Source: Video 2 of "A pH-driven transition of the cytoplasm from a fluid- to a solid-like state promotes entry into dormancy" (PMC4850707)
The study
The authors ask how cells enter and leave dormancy when energy runs out. Working mainly in budding yeast, they manipulate energy supply and cytosolic pH and examine the physical properties of the cytoplasm and the state of the cells.

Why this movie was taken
It accompanies experiments in which cytosolic pH is set directly. Saccharomyces cerevisiae cells sit in a microfluidic flow chamber, where the fluid can be exchanged during imaging. They receive SD-medium (synthetic growth medium) or buffers of different pH containing 2 mM DNP, a protonophore that carries protons across the cell membrane and brings the inside pH to that of the outside. A label at the bottom of the frame names the current fluid; the first and last frames are in SD-medium. Single-panel brightfield, no fluorescent marker. The printed clock runs from 0 to 600 min over 61 frames, so about 10 min per frame. Strain and scale are not stated for this movie.

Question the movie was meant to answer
Do repeated changes of cytosolic pH affect the viability of yeast cells, and how do the cells behave in each fluid?

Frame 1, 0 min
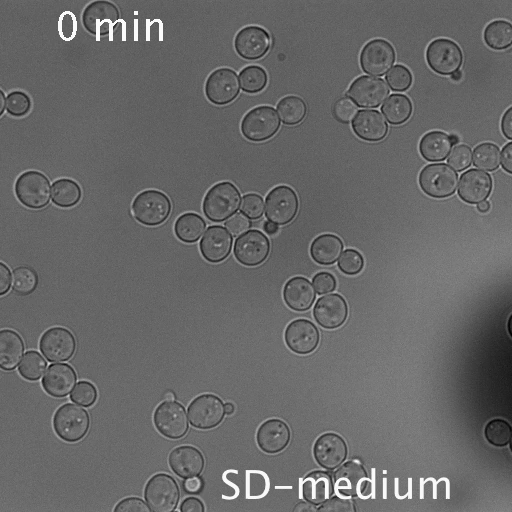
These budding yeast appear to be an asynchronous, proliferating population in glucose-containing SD-medium. Some mothers carry buds that have only just emerged, others have a large daughter still pressed against them, and some cells show no bud, so the cell cycle stages are mixed. One still cannot prove growth; coming frames must show buds enlarging.

Each cell is a turgid protoplast in an elastic wall, and the smooth, round to oval outlines fit intact turgor. Brightfield contrast comes from refractive index: the interiors look fairly even, with faint rounded areas that are probably vacuoles and a few small granules, perhaps lipid droplets or vacuolar inclusions.

From other work, glucose-fed yeast keep their cytosol near neutral even in acidic medium, because the plasma membrane ATPase Pma1 spends ATP to export protons while the V-ATPase loads them into the vacuole. When energy fails, pumping falters and the cytosol acidifies. DNP will bypass this control by carrying protons across the membrane, so that buffer pH sets cytosolic pH. It also uncouples mitochondria, so DNP may add to energy stress.

The test is whether growth stops, whether the cytoplasm changes texture, and whether these same cells resume budding when medium returns. No cell is obviously collapsed or lysed at this baseline.

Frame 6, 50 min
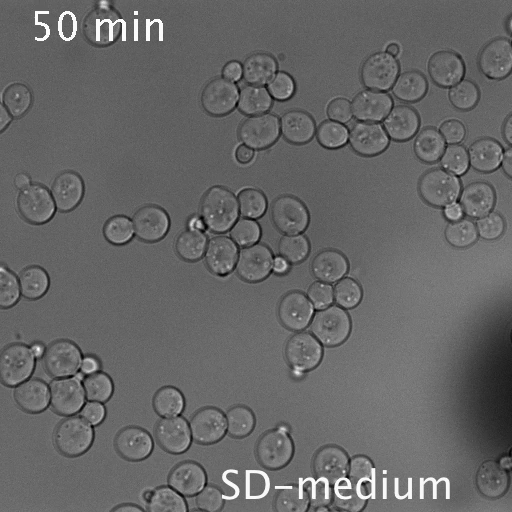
The population is proliferating in SD-medium, which settles the growth question left open at time zero. Buds enlarge steadily: a lone cell beside the central cluster shows a tiny bud by 10 min and carries a sizeable daughter by 50 min, while other buds that had just emerged have become nearly daughter-sized.

New buds keep appearing, so cells are still passing Start, the commitment to a new cycle. In several mother-daughter pairs, the larger cell buds again while its smaller partner only enlarges. This fits the known asymmetry of budding yeast, in which small daughters need a longer G1. Underneath, actin cables probably direct secretory vesicles to the bud, where turgor expands newly made wall.

Interiors remain fairly even, with small granules changing position or focus between frames; bright or dark buds probably lie out of focus. There is no lasting change in cytoplasmic texture and no evident lysis. This is the reference rate against which a DNP-induced arrest can be judged.

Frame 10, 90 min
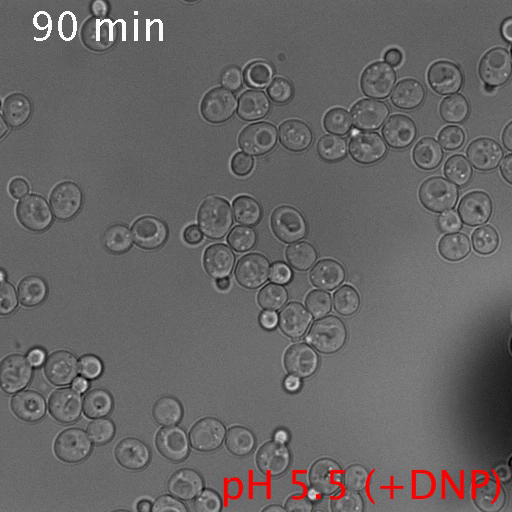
The population stops growing soon after pH 5.5 buffer with DNP arrives. Buds that were enlarging in SD-medium, including one just emerging below the central cluster at 60 min, stay nearly the same size from 70 to 90 min, and a thin nub and a refractile speck in the neighbouring group, probably buds at the moment of emergence, stay as they are. The budded cell newly wedged below the cluster was probably carried there by the fluid exchange, since a similar budded cell vanishes from the cluster's opposite flank in the same 10 min.

Between 60 and 70 min, many cells also reorganise internally: round compartments, probably vacuoles, become sharply outlined against a more refractile, uneven cytoplasm. This persists through changes in focus. Vacuoles may have fused or swollen, or the cytosol may have become denser; cells also look slightly smaller, consistent with water loss, though focus affects their edges.

Probably, protons entering through DNP acidify the cytosol and dissipate the gradients that power transport, while uncoupling drains ATP. Lost nutrients could contribute to arrest. Intact outlines and no evident lysis suggest arrest rather than death, but only regrowth can test viability.

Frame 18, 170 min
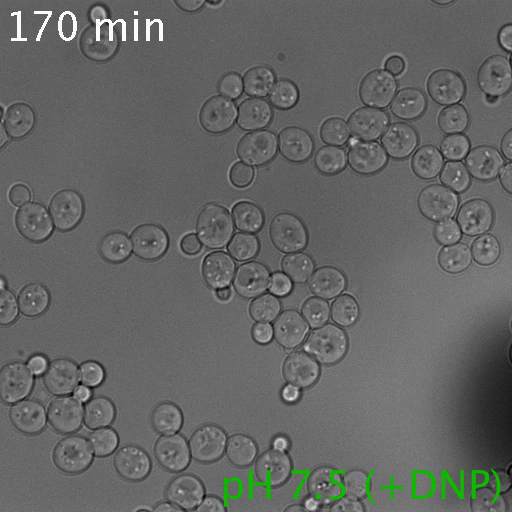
The cells largely reverse their internal change once pH 7.5 buffer replaces pH 5.5, yet they do not visibly resume growth. Sharply outlined vacuoles persist at 120 min, the first view in the new buffer, when outlines still enclose roughly 6% less area than in similarly focused cells at 60 min. The vacuoles fade in many cells by 130-140 min, and interiors stay more even through 170 min. Re-swelling seems likely, but spacing between neighbours widens by only 1-2% and focus affects the edges.

Because DNP remains, this reversal suggests that the refractile texture depends on acidic pH more than on DNP or uncoupling alone. In other work with such buffers, the translation factor eIF2B forms filaments at pH 5.5 but not at pH 7 (PMC7358136), so probably assembled or densely packed macromolecules dispersed here; a difference in buffer osmolarity could contribute.

Reversal is incomplete in one cell of the upper group: its vacuole, the most sharply outlined of all at pH 5.5, gives way to several dark compartments by 170 min. Buds enlarge little, and no clear new buds emerge, so neutral pH does not suffice for proliferation, probably because uncoupling, lack of nutrients or both still limit growth. No lysis is evident; viability remains untested.

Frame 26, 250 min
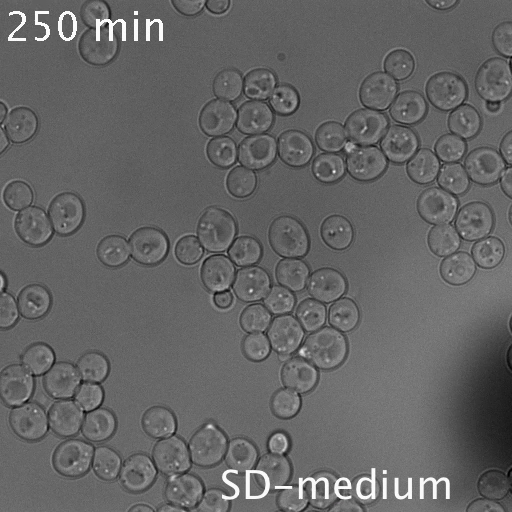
The population is growing again in SD-medium, showing that most visible cells kept a working growth machinery through both DNP buffers. Buds that stalled around 70 min change little at 180-200 min, then enlarge clearly from about 210 min; several are nearly daughter-sized by 250 min. One cell in the lower chain also forms a pointed, refractile tip at 240-250 min, probably a new bud emerging.

The lag probably reflects DNP washout, recovery of ATP and proton pumping, and repolarisation of actin and secretion toward existing buds. Recovery is uneven, and the smallest buds lag: one beneath the central cluster grows only slightly, and the nub and speck that had barely emerged beside it when DNP arrived hardly change. The isolated cell beside that cluster at 210 min was probably displaced from it, since a cell leaves the cluster's upper edge in the same interval.

Many vacuoles look round and distinct again from about 200 min, while the surrounding cytoplasm stays fairly even. Vacuole visibility alone is therefore a poor sign of acid arrest. The cell in the upper group with several dark compartments stays coarse, and its daughter becomes granular too. No lysis is evident.

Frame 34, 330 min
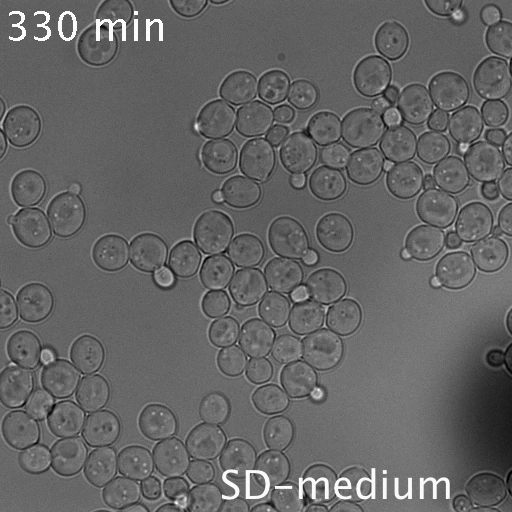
The population has moved from finishing stalled buds to starting new cell cycles: a wave of new buds emerges, most of them between about 290 and 330 min. The refractile tip in the lower chain is confirmed as a bud, rounding up by 280 min and enlarging afterwards. The large egg-shaped cell by the central cluster forms a point at 290 min and carries a distinct bud by 320-330 min.

Not every small bud here is new. The lagging bud beneath the cluster, and the nub and speck that had barely emerged before the DNP buffers and then stalled for some 200 min, begin to grow at about 260-290 min. They were delayed rather than lost, well behind larger stalled buds that restarted at about 210 min. Probably a bud with little wall and few organised secretory tracks takes longer to restart.

The clustering of new buds suggests that many other cells were held before Start and passed it together after rebuilding energy, biosynthesis and size. Probably G1 cyclins then activated Cdk1, and Cdc42 directed secretion to new bud sites. Synchrony is partial: the isolated cell enlarges slightly but remains unbudded.

Vacuoles become less conspicuous, through remodelling or changing focus. No lysis is evident, so viability after the DNP sequence appears high.

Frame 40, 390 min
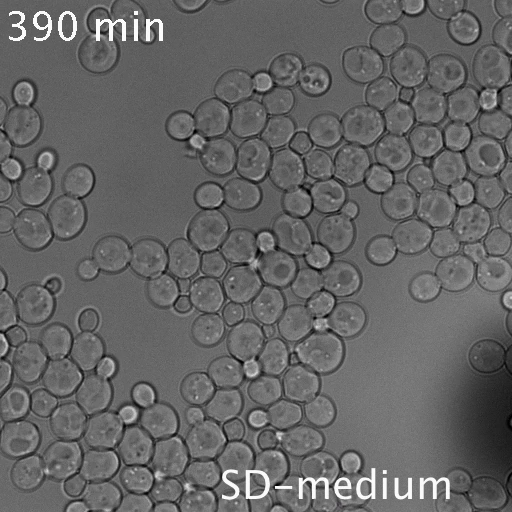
The population is now growing at close to its pre-treatment pace, as the buds of the recovery wave mature and lagging cells enter the cycle: cell-covered area rises by about a quarter in this hour, against nearly 30% in the first 50 min. Two cells at the lower edge of the right-hand colony carried tiny buds at 330 min and bear substantial daughters by 390 min, similar to the fast bud growth seen before DNP.

The isolated cell that had stayed unbudded forms a point at about 350 min and carries a clear small bud by 390 min, so its arrest was prolonged rather than permanent. Several other unbudded cells start buds around 350-370 min. Probably they needed longer to restore energy or reach the size for Start; small or newly born cells would lag even without stress.

Expanding colonies push together and neighbouring cells flatten against one another, as turgor-driven growth fills the gaps. Interiors stay fairly even in most cells, with changing granules and vacuoles but no return of the acid-buffer texture. No lysis is evident, strengthening the case for high viability after the DNP sequence.

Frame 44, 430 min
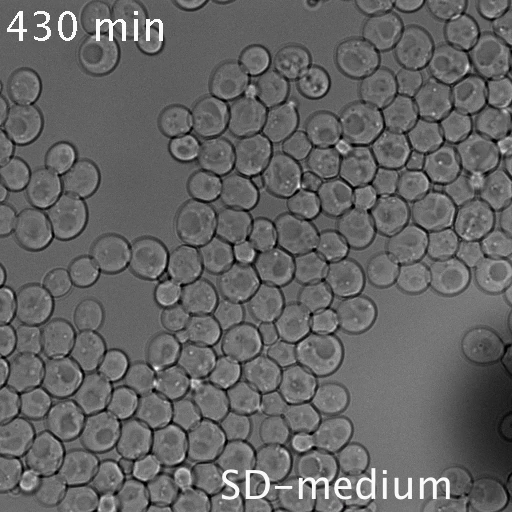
The population is back in sustained proliferation: buds are maturing into daughters while other cells are already starting the next cycle. A tiny bud on the left flank of the central cluster becomes a substantial daughter by 430 min, about as fast as before DNP. An unbudded cell at the cluster's edge forms a refractile tip at 410-420 min, probably a new bud, so cells are still passing Start.

Growth now closes the remaining space. The central cluster meets its neighbouring colonies, and turgid cells press into polygons with flattened contacts. Some neighbours shift abruptly between 420 and 430 min, probably pushed past one another by growth pressure rather than newly born.

Recovery is not uniform. Two cells at the top of the upper group keep coarse, granular vacuole-like interiors and scarcely enlarge or bud. They are a mother and the bud she was making before DNP. Both looked even and grew normally then; she showed the most extreme vacuole in pH 5.5 buffer, and their granularity dates from the buffers, so arrest or damage by the treatment is likely, although they have not lysed. Elsewhere interiors stay even, indicating that the earlier texture change left no widespread visible mark.

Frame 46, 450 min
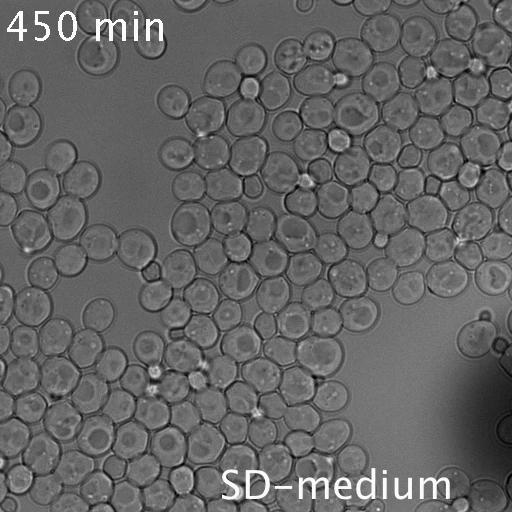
The population keeps starting new buds, many of them visible at once, so cells that recovered from the DNP sequence are going on to further divisions. The refractile tip at the edge of the central cluster is confirmed as a bud, rounding up by 450 min. Small buds also emerge at several junctions in the right-hand colony, while one between two large cells there grows from a speck into a substantial bud within 20 min. These buds come some 120-150 min after the earlier wave, so partial synchrony left by the shared arrest may contribute. However, new buds also appeared at 350-370 and 410-420 min, without a clear lull, and a larger population yields more buds.

The isolated cell at the right now shows a small bud on its free side. A second beside its neighbour probably belongs to that neighbour, since yeast normally make one bud per cycle.

Expansion continues to reshuffle cells, abruptly in the left-hand chain between 440 and 450 min. The two granular cells were displaced together toward the right-hand colony but neither enlarged nor budded.

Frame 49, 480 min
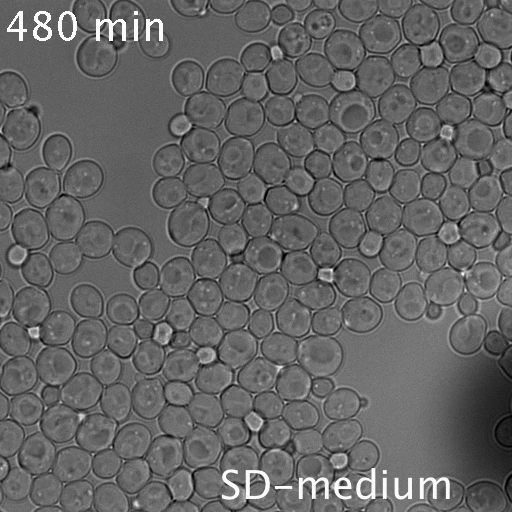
The population goes on budding vigorously: most buds that had just appeared are growing into daughters while more cells pass Start. On the left edge of the right-hand colony, a faint tip at 450 min becomes a round bud by 480 min, and several junction buds there roughly double in width. A new bud also emerges between packed cells at 460 min and enlarges. Such speed implies well-supplied, polarised secretion and wall synthesis, so the DNP sequence has left little visible growth defect.

Buds trapped between neighbours grow angular, so turgor seems sufficient to expand new, compliant wall into tight gaps. Crowding does not yet appear to limit growth.

The mother of the two granular cells now looks smoother, though focus may contribute, and a new bud lies at her junction with other cells, parentage unclear. My suspicion of lasting arrest or damage is therefore weakened for her; her daughter stays granular and unbudded. No lysis or acid-type texture is evident.

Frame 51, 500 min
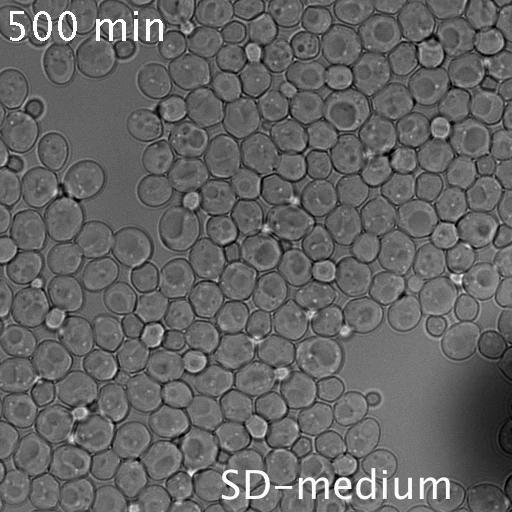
The population is still growing fast in SD-medium, finishing one round of buds while starting more. On the left-hand chain, a dark tip beside a large cell becomes a round bud by 500 min, and a tiny bud on the open lower edge of the packed colony also clearly enlarges. Refractile specks appear or expand at other cell junctions, probably young buds, though their parent cells are hard to assign.

Growth pressure is still moving whole groups of cells: the packed colony's left border advances outward, and cells below the chain fill much of the remaining gap. A full-sized cell seen at that border by 500 min was probably displaced or carried there, not born within 10 min.

The remaining granular cell is still unbudded, whereas its former partner stays smoother. Distinct vacuoles persist in some cells without the widespread acid-type texture, and no lysis is evident. Crowding has therefore not halted proliferation.

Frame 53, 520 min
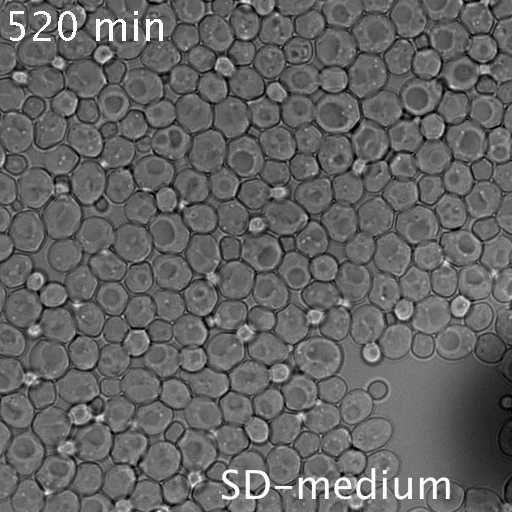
The population keeps growing in SD-medium, and its expansion has nearly closed the gap between the left-hand chain and the packed colony. The colony's border cells advance by 510 min, by more than a cell diameter, while the chain hardly moves; by 520 min the two groups are almost continuous. Such rapid closure needs no burst of births: growth throughout the colony pushes its edge outward, and cells probably slide past one another in abrupt steps.

Cells are still passing Start. A chain cell facing the gap shows a tiny bud at 510 min that remains visible at 520 min, and a speck at the upper colony's lower margin becomes a round bud. The bud on the open edge also enlarges, probably sustained by polarised secretion.

More large cells now show distinct round vacuoles, but with continued budding and no label change this more likely reflects focus or vacuole remodelling than acidification. The remaining granular cell keeps its dark compartments and shows no clear bud. No lysis is evident.

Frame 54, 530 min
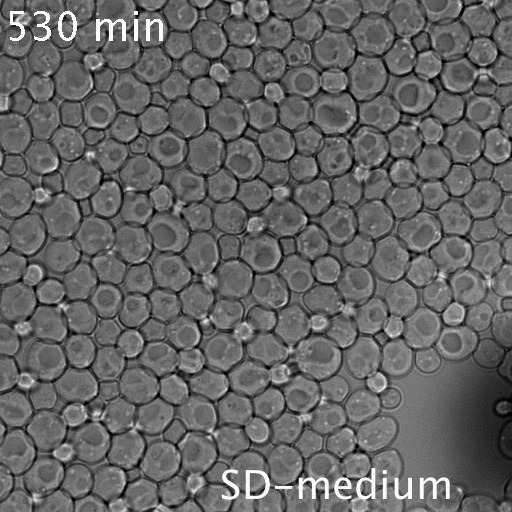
The population is still growing in SD-medium, and that growth has now joined the left-hand chain and the packed colony into one nearly continuous sheet. Cells on the two sides of the former gap meet, with only small interstices left between them. The small bud that stood free there at 520 min is wedged between neighbours and has become almost rectangular, so its young wall is probably compliant enough to yield to contact pressure from turgid cells.

Bud growth continues: a small bud in the upper left of the sheet enlarges modestly, and a small outlined body appears in a nearby interstice, probably a new bud. Cells at the remaining open edge are pushed outward, including a small round one, so expansion is relieved where space remains.

Large vacuoles look somewhat more distinct in many cells, but without a fluid change or growth arrest I would not read this as acidification. The granular cell becomes squarer without clearly enlarging or budding. No lysis is evident.

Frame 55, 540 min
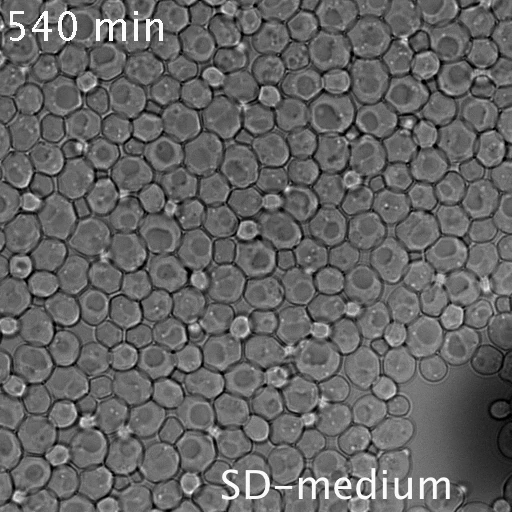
The population is still growing in SD-medium, and the joined sheet now relieves its crowding by spreading outward. Cells at the left border shift further left while those along the remaining open edge advance into free space. Cells in between move less, as expected if growth throughout the sheet adds area and pushes the margins apart.

Bud growth continues under this pressure. Two refractile specks at cell junctions, one in the left part of the sheet and one in the upper right, round up into small buds, though rising into focus could exaggerate the change. A small angular bud lower down enlarges slightly and stays faceted. Two cells at the open edge show pointed tips, perhaps emerging buds.

Neighbours also slide and a gap opens between them, so contacts are still being exchanged rather than locked in place. Vacuoles remain distinct, but the cytoplasm around them is even. The granular cell is unchanged and no lysis is evident, so proliferation persists despite near-confluence.

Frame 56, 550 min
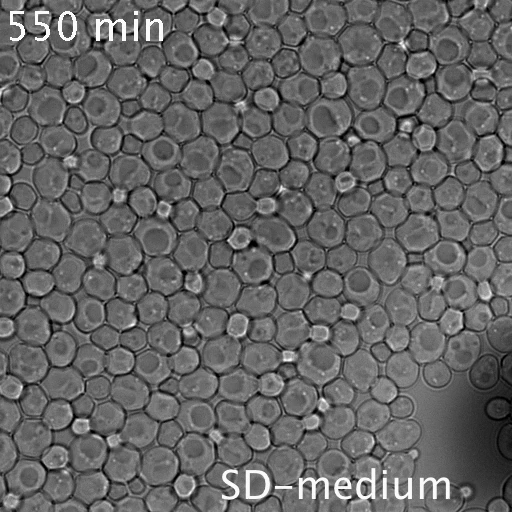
The population is still growing in SD-medium, and its spread now locally unloads the crowded sheet. Upper-left cells shift further outward and small gaps open between them. Several small cells there that had been faceted become rounder, and a nearly rectangular bud wedged between two large cells turns oval. Their angular shapes were therefore at least partly elastic: turgor rounds the wall once neighbours stop pressing, although bud growth may contribute.

Budding continues meanwhile. The tips at the open edge now look like young buds: one carries a small knob and another ends in a rounded, refractile body. A dark sliver squeezed between upper-left cells widens into a small triangular bud, and a faint junction speck nearby becomes a distinct square body, probably another bud coming into focus. Polarised secretion probably sustains this growth. Vacuoles stay distinct in an even cytoplasm, without evident lysis or acid-type texture.

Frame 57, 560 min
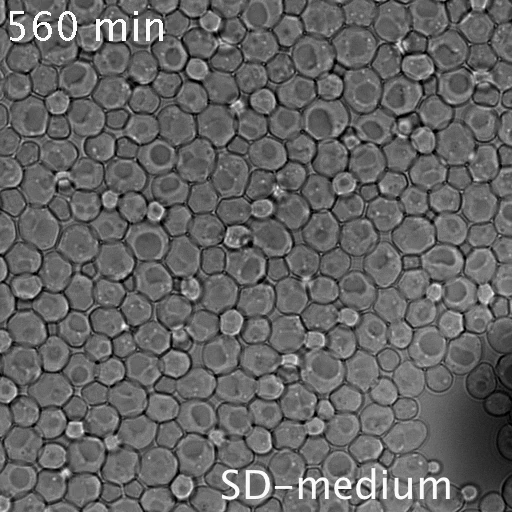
The population is still budding in SD-medium, and the brief unloading of the upper-left sheet has partly reversed. Cells there shift further outward, but the wedged bud that had turned oval looks squarer again and a small rounded neighbour is faceted once more. Such shape switching within 10 min supports elastic deformation of turgid cells by changing contact forces, rather than permanent moulding of their walls.

Both tips at the open edge are now confirmed as buds: the small knob becomes round and the other refractile body enlarges. In the left part of the sheet, a junction speck is replaced by a small outlined body and another appears at a nearby contact. These are probably young buds, although movement into focus could make them appear suddenly. Polarised secretion probably continues despite crowding.

Vacuoles remain distinct without widespread acid-type texture, and no lysis is evident.

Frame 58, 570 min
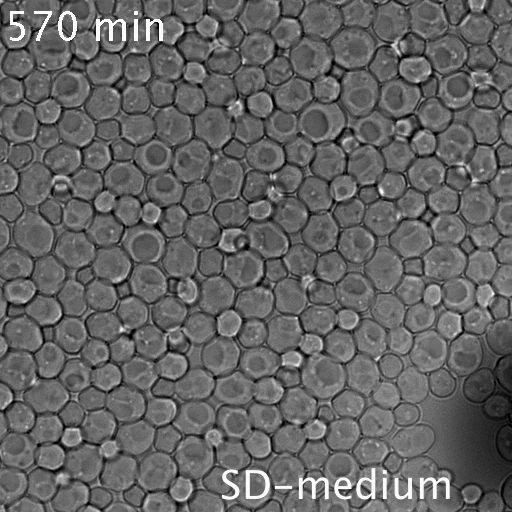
The population is still growing in SD-medium, and the pressure of that growth keeps pushing the sheet outward. Upper-left cells move together toward the left and down as others crowd in behind them, while border cells advance into the remaining open space. Most neighbours stay together, so this is mainly collective flow, with a few contacts rearranging.

Buds enlarge along the way: two refractile buds in the left part of the sheet widen modestly, as does a small angular one below them, and a bud at the open edge also grows. Polarised secretion probably continues despite crowding. Two small faceted cells in the upper left become rounder again, another sign that contact forces reversibly deform turgid cells.

Individual vacuoles fade in some cells, including a bean-shaped one on the right, but persist in others. Such unsynchronised change fits vacuole remodelling or focus better than a shift in cytosolic pH. No lysis is evident.

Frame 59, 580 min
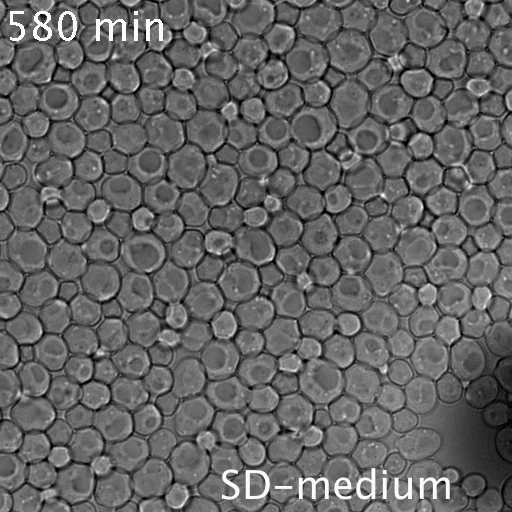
The population is still growing in SD-medium, and growth spread across the sheet keeps driving it outward. Cells on the left move down and outward, those in the middle less, and those on the right barely at all. Displacement that accumulates across the sheet is expected when many cells each add area; a uniform drift would move them all alike.

Buds enlarge while being carried along. A refractile bud below two large vacuolated cells in the upper left widens and becomes five-sided against its neighbours. A junction speck farther right becomes a faceted body, and another now appears as a small round bud, although focus may contribute. Polarised secretion probably still outpaces the resistance of crowding.

Vacuoles change cell by cell: a large round one becomes irregular, a lobed one fades and others sharpen, again favouring remodelling or focus over a common pH shift. No lysis or acid-type texture is evident, so recovery from the DNP sequence remains durable.

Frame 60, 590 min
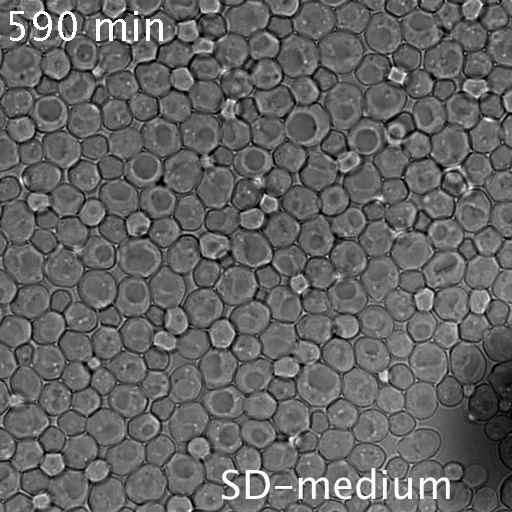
The population is still growing in SD-medium, and the lower-left part of the sheet now loosens as its cells move further left and down while those on the right move less. Gaps widen between neighbours, and two small cells that had been squeezed into nearly square shapes become pear-shaped with rounded ends. As before, turgor probably rounds their elastic walls once contact pressure falls.

Budding continues. A refractile speck at a junction in this loosened area becomes a distinct small bud, and another in the upper right becomes a larger square body, though focus may exaggerate both. Elsewhere, buds still wedged between neighbours look sharply faceted, so relief is local.

One large vacuole changes from irregular to round, probably by remodelling, without a widespread acid-type texture or evident lysis. Growth therefore remains durable after the DNP sequence.

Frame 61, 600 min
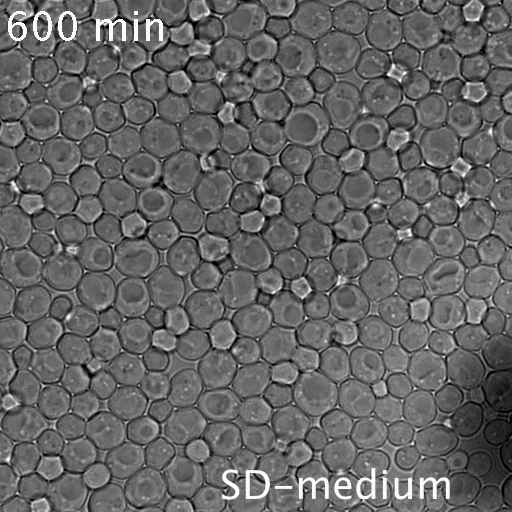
The population ends the movie still growing and budding in SD-medium, roughly seven hours after medium returned. In the right-hand part of the sheet, refractile slivers at three cell junctions become small, four-sided bodies. These are probably buds squeezed into corners, though a rise into focus could exaggerate their growth. A rounded body that overlapped a darker cell also now sits beside it as a faceted cell, and two other small cells switch from dark to bright. Crowding therefore probably shifts cells in height as well as sideways. Cells at the upper left still move outward, and an oval cell at the opposite edge moves into open space.

Vacuoles remain varied, and the acid-buffer texture has not returned across the sheet. The granular cell persists beside its mother, whose interior looks coarse again, and neither carries a bud that can be assigned to it, without evident lysis. One pH 5.5-to-7.5 DNP sequence thus left most visible cells viable. However, this final sheet consists largely of descendants, so rare non-growers are diluted, and the effect of repeated cycles remains untested here.

